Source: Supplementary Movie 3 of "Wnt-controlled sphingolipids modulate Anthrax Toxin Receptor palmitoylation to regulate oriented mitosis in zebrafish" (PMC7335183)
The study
The authors film zebrafish embryos during gastrulation and ask what sets the direction in which epiblast cells divide, testing Wnt ligands, membrane lipids and a transmembrane receptor.

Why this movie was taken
It is the wnt5b knock-down condition (embryo injected with wnt5b morpholino at the one-cell stage), with no lipid added; the identification comes from the movie number and its citation in the text, as the file has no descriptive caption. Dorsal epiblast cells are filmed live by confocal microscopy from about shield stage (about 6 h post fertilization). The single grey channel is H2A.F/Z:GFP, a histone marker that labels nuclei and chromosomes, so chromosome separation at anaphase can be followed. White double-headed arrows were added by the authors; in the matching figure they mark division axes. Animal pole is up, so the animal-vegetal axis is vertical. One panel. The methods give z-stacks every 2 min for such movies; no clock or scale bar is visible in the frames supplied.

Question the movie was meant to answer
When wnt5b is knocked down, how are epiblast cell divisions oriented relative to the animal-vegetal axis?

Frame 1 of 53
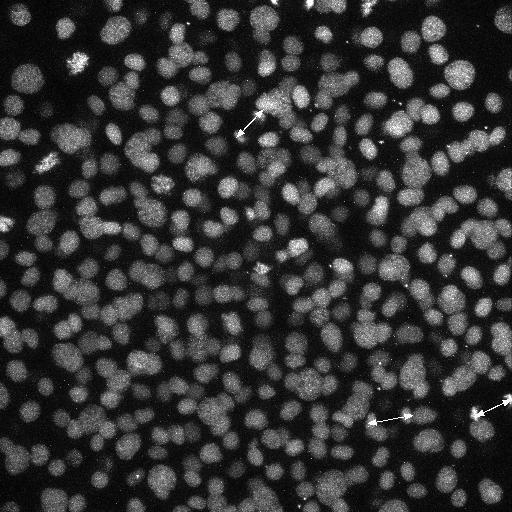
This is the dorsal epiblast of a zebrafish embryo at the start of gastrulation, a sheet of dividing cells that will form ectoderm, including neural tissue. Each cell is seen only through its chromatin, labelled by H2A.F/Z:GFP. Compact interphase nuclei crowd the field, and the much larger, dimmer ones among them probably belong to the overlying enveloping layer.

At mitosis the spindle sets the axis along which sister chromatids separate, and so where the two daughters are placed. Earlier zebrafish work found that dorsal epiblast divisions tend to align with the animal-vegetal axis and that this bias needs Wnt/planar cell polarity signalling, helping the tissue elongate. Wnt5b is a secreted ligand linked to that pathway; reducing it tests whether spindles still find the axis.

The knock-down has not stopped the cells cycling. Most are in interphase, but a few have condensed, ragged, bright chromosomes, including a tilted bar that looks like a metaphase plate seen edge-on. Three cells have separating chromosome sets marked by the authors: one division is oblique, roughly 45° from the animal-vegetal axis, and two lie closer to perpendicular to it. None is well aligned, but three divisions cannot establish randomization.

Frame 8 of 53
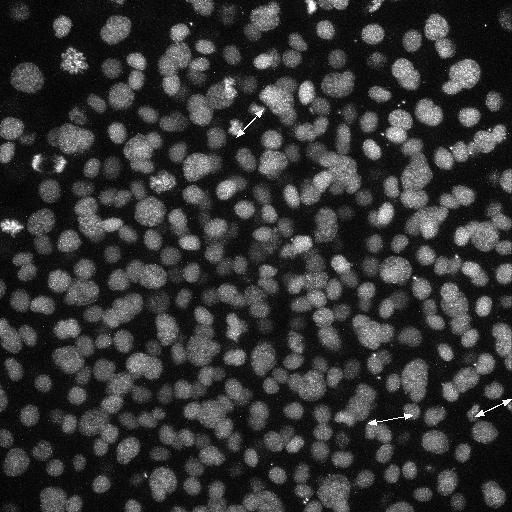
The tilted chromosome bar on the left side of the field is confirmed as a metaphase plate, and this cell now divides almost perpendicular to the animal-vegetal axis. Its plate first swings until it lies parallel to that axis. Sister chromatids then separate sideways into two facing sets. A plate lies across its spindle, so the spindle axis turned roughly 50° away from animal-vegetal before anaphase, assuming little out-of-plane tilt. Spindle rotation is therefore still possible in this cell; with Wnt5b reduced, probably the directional cue is what is weakened, though one cell cannot show that.

Another condensed plate at the left edge lies nearly crosswise to the animal-vegetal axis, predicting a more aligned division if it holds, but it has not separated. Chromatin in the three marked divisions is dimming and rounding, as expected when telophase chromosomes decondense; those arrows record past anaphases. The large ragged chromosome cluster near the animal side stays in prometaphase, possibly in an enveloping-layer cell.

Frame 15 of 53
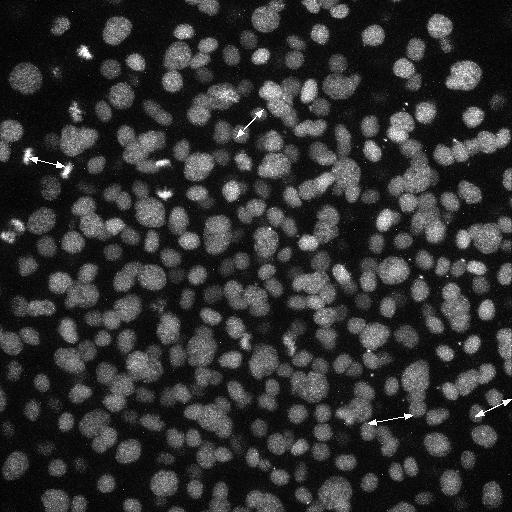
The knocked-down epiblast now produces one division well aligned with the animal-vegetal axis, so low Wnt5b does not force spindles sideways. This cell, central to the marked divisions nearest the animal side, holds ragged prometaphase chromosomes, gathers them into a roughly crosswise plate, then quickly pulls sister sets apart within a few degrees of that axis. Slow congression followed by abrupt separation fits anaphase waiting until kinetochores are attached and the checkpoint is satisfied.

Other spindles choose differently. The authors' new arrow confirms the near-perpendicular division. The left-edge plate, which I expected to divide more nearly aligned, tilts and separates at about 40°. The large chromosome cluster I placed in prometaphase also appears to divide, obliquely, with one set much dimmer, so probably partly out of plane, making its angle unreliable.

This spread fits a weakened directional cue with working spindles, though cell shape or neighbour contacts could set individual axes, and the sample remains small.

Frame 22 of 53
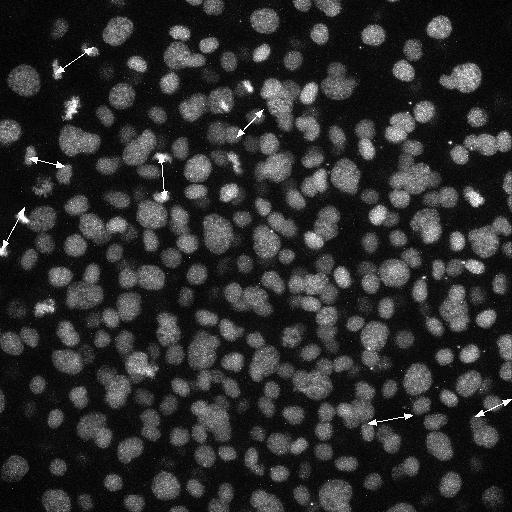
Wnt5b-depleted spindles keep turning, both before and during anaphase, and settle on varied axes. In a cell toward the vegetal side, the chromosome plate turns from nearly parallel to the animal-vegetal axis to about 70° from it between frames 14 and 21, so its spindle has swung by roughly 70° toward that axis. The plate has just become a round mottled mass, as at anaphase onset in earlier divisions. A large, sustained turn is therefore still possible with Wnt5b reduced. Cortical dynein pulling on astral microtubules probably drives it; Wnt/PCP signalling would bias where it pulls.

The left-edge sister sets turn as they part, from about 44° to the 28° the authors mark. Other new arrows put the central division at about 5° and the oblique animal-side one at about 55°; its dim partner set has brightened, so both sisters now lie in view. Animal to the central cell, an unmarked anaphase parts two facing bars at roughly 53°.

Far to the right, one round interphase nucleus condenses into a ragged prometaphase cluster and then a compact oblique plate within a few frames, so mitotic entry and congression look intact. The spread still fits a weakened bias rather than a new preferred axis, without a control here.

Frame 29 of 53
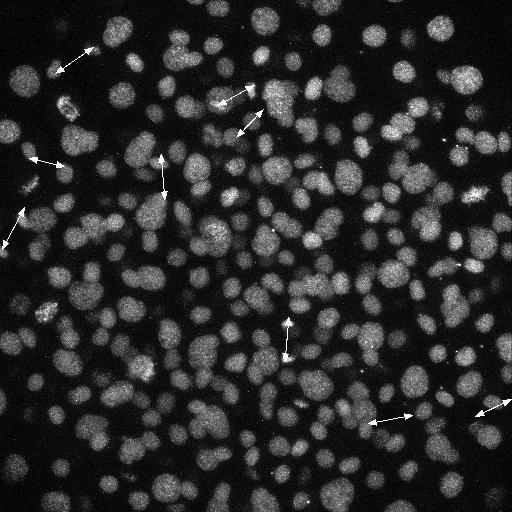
The vegetal Wnt5b-depleted cell whose plate had turned nearly crosswise now completes anaphase. Its chromatin splits at frame 23 at about 26° from the animal-vegetal axis, reaches 8° one frame later, and the authors mark it at about 5°. This second closely aligned division shows that spindles can still find this axis with Wnt5b reduced, by chance or through residual Wnt, cell shape or another cue. The opposite also happens: the pair I put at roughly 53° is now marked at about 61°, its sisters having turned away from the axis as they parted.

Other cells have not committed. In the cell far to the right, the plate swings from one oblique tilt through crosswise to slightly oblique the other way without separating, so its spindle is probably still rotating. At the left edge, a prometaphase cluster narrows to an oblique plate, predicting an oblique division.

Just above it, a plate that was edge-on at frame 22 broadens into a mottled rosette through frame 28, so its spindle probably tilted out of the epithelial plane for a time. At frame 29 it opens into an elongated ring with two facing arcs, about 37° from the axis: this is early anaphase, with the spindle back near the plane.

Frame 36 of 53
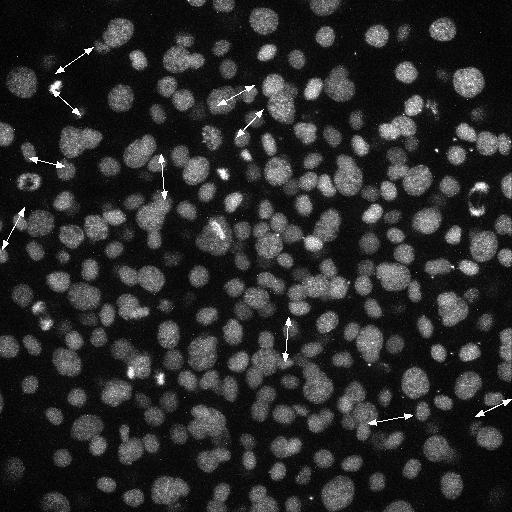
Six Wnt5b-depleted cells pass through anaphase or are entering it, on axes that span almost the full range. The far-right cell's plate rocks around crosswise, rounds up and splits into two facing arcs within 10° of the animal-vegetal axis. The left-side prometaphase cell in the vegetal half forms a thin oblique plate, and its sister sets begin to part at roughly 25-30°. Another vegetal cell separates its sisters at about 77°, while a pair near the centre, parting since frame 31, lies at roughly 50°.

The early anaphase at the left edge separates fully, and the authors mark it at about 48°. The plate below it has swung to within about 20° of upright and now opens into a similar ring, so it too is probably starting anaphase; its plate predicts sideways separation. A rounded or ring-like frame precedes separation in these cells, so by itself it marks anaphase onset rather than a spindle seen end-on.

Near the centre, a bright oblique plate gathers, predicting another division off axis. Rotation, plate formation and segregation all proceed, so the spindle machinery seems intact. The spread fits a missing or weakened shared cue, though without controls it cannot be attributed to Wnt5b loss.

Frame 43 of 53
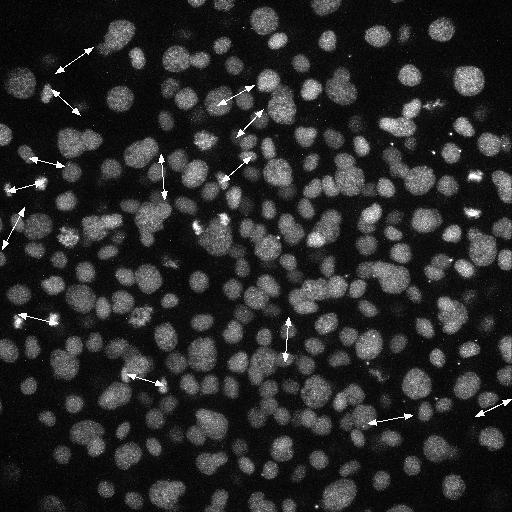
The Wnt5b-depleted cells finish a cluster of anaphases, and several end far from the animal-vegetal axis. The left-edge ring opens sideways and its sisters are marked at about 76°. The far-right cell instead remains aligned, its compact sister sets now about 5° off axis. Near the centre, the oblique plate splits at roughly 65° and reaches about 73°, still unmarked, while the authors' arrows put the earlier central pair at about 49° and the vegetal pair at about 73°.

The left-side vegetal division shows that an axis can change after chromatids separate. Its sister sets lie at 26-29° in frames 35-36, then swing steadily through 50° and 64° while moving apart, and the authors mark them at about 77°. The spindle therefore probably kept rotating in anaphase, perhaps through uneven cortical pulling or the shape of the elongating cell, though out-of-plane tilt could exaggerate the turn.

In the left vegetal half, a cell already condensed since about frame 36 shows a bar at frames 38-41 that broadens into a mottled rosette, so its spindle probably tilts out of plane. Another left-side nucleus condenses into a ragged cluster, so mitotic entry continues. The wide spread still argues against one replacement axis.

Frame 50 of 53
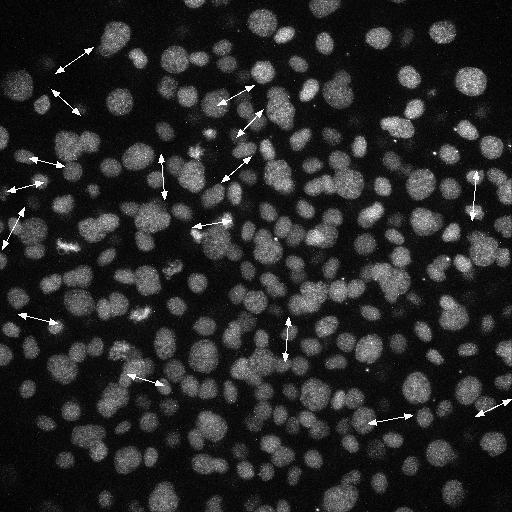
The Wnt5b-depleted cells still divide on both extremes. The authors now mark the central pair at about 79°; its sisters first parted nearer 65°, so this axis also turned during anaphase, away from animal-vegetal. They mark the far-right pair at about 5°. Of 16 marked axes, four lie within 30° of the animal-vegetal axis, four between 30° and 60°, and eight beyond 60°. Earlier work would predict clustering near the axis in normal embryos, and this tally shows none. A random spread puts about five beyond 60°, so the excess could be chance.

A ragged cluster just animal to the central pair parts into two unequal sets, at about 44° turning to 35°, without a clear edge-on plate just before, so its spindle probably tilts out of plane. The mottled vegetal rosette narrows back to a crosswise plate, then tilts about 20°, so a spindle that tilted away has probably returned toward the plane. The other left-side cluster forms a plate tilted the opposite way by about 15°. If held, both would divide fairly near the axis. Chromatin in the marked left-edge daughters dims and rounds, so mitotic exit proceeds normally.

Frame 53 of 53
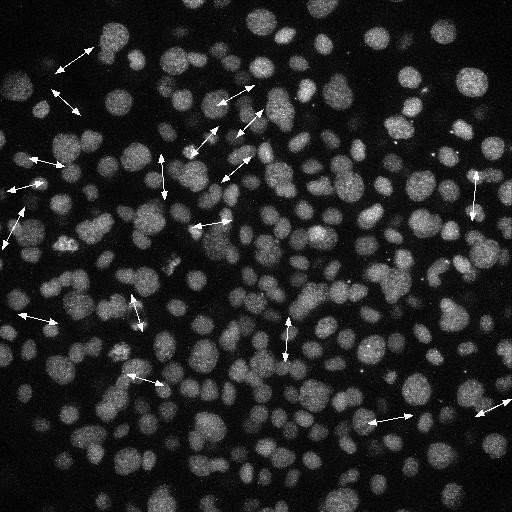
The Wnt5b-depleted epiblast ends with two more divisions on different axes. The vegetal rosette cell's plate opens into a hollow ring and splits into two facing sets one frame later, about 16° from the animal-vegetal axis. As before, slow plate positioning precedes abrupt chromatid separation. The authors mark the unequal pair just animal to the central pair at about 42°, near my estimate.

Other cells remain uncommitted: the left-side plate broadens into a mottled mass without separating, probably as its spindle tilts, so my prediction is untested. A ragged cluster nearby narrows into an oblique plate, predicting a division well off axis. The central pair's chromatin dims, fitting mitotic exit.

The 18 marked axes now divide 5, 5 and 8 among 0-30°, 30-60° and 60-90°, close to the six each expected at random. This movie therefore shows working spindles without a detectable shared animal-vegetal bias. That fits Wnt5b normally supplying or supporting the orienting cue, but attributing the loss to Wnt5b needs matched controls and rescue.

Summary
The dorsal epiblast is a proliferating sheet in which each mitotic spindle decides where daughters are placed. Earlier work found that Wnt/planar cell polarity signalling aligns early gastrula divisions with the body axis, though whether this drives axis extension is disputed [PMC5319674]. Cortical dynein pulling on astral microtubules probably turns the spindles. Only chromatin is visible here, so spindle axes are inferred.

With Wnt5b reduced, cells keep cycling: nuclei condense, plates form, sisters separate and chromatin decondenses. Cells followed from condensation take roughly 14-17 frames to reach anaphase. At the stated 2 min per stack that is about 30 min, and 53 frames would span about 104 min; nuclei shift less than one nuclear width over the whole movie, so the true interval may be shorter. Three divisions are marked at the start. By frame 15, one cell has divided near-perpendicular to the axis and another about 5° from it. A second division at about 5° separates at frames 23-24. Seven of the 15 anaphases that begin in view start between frames 28 and 40, several ending far off axis, while the far-right cell separates at about 5°. By frame 53 the marked axes range from about 5° to 79°.

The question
Divisions show no detectable shared animal-vegetal orientation. Of 18 marked axes, 5 lie within 30° of that axis, 5 at 30-60° and 8 beyond 60°; random in-plane orientation predicts six each, and the angles do not differ from random (mean 49°). Frames 15 and 43 show contrasting outcomes side by side, and frame 53 gives the full tally.

The movie answers the descriptive question fairly clearly, but the causal one only partly. In two other movies of the study, whose conditions I could not confirm, marked axes average 17° and 26° from vertical, so alignment is readable when present; a third averages 38° and is not distinguishable from this one. Eighteen divisions in one embryo cannot exclude a weak residual bias or a mild perpendicular excess, and out-of-plane tilt is unmeasured. Matched controls, more embryos and wnt5b RNA rescue are needed before attributing the missing bias to Wnt5b loss.

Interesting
Axes keep turning after sisters separate. A left vegetal pair goes from about 27° to 77° over frames 35-40. Of eight divisions with clear turns during anaphase, four turn toward the animal-vegetal axis and four away. In fly wing disc, by contrast, spindles are oriented about halfway from nuclear envelope breakdown to anaphase [PMC4958339]. Here cortical pulling may fail to hold an axis. Confidence is moderate for the turning, low for the cause. Track centrosomes in three dimensions in control and knock-down embryos, with dynein perturbation.

Large turns before anaphase also survive. One vegetal spindle swings about 70° toward the axis before dividing at 5°, while another turns about 50° away. Turning without a shared target fits a lost cue rather than a lost motor. Confidence is moderate.

Some spindles probably tilt out of plane before anaphase: in at least three cells an edge-on plate becomes a mottled rosette for several frames, then the sisters part in view. The brief ring just before separation is probably early anaphase, not tilt. Wnt5b loss might loosen planar confinement, or this may be normal. Confidence is moderate. Measure tilt from the original z-stacks and compare controls.

Neighbouring axes do not look coherent. Five oblique divisions on the animal side tilt the same way at 42-61°, but one beside them tilts the opposite way at 48° and another lies at 5°; nearest-neighbour angles match shuffled positions.

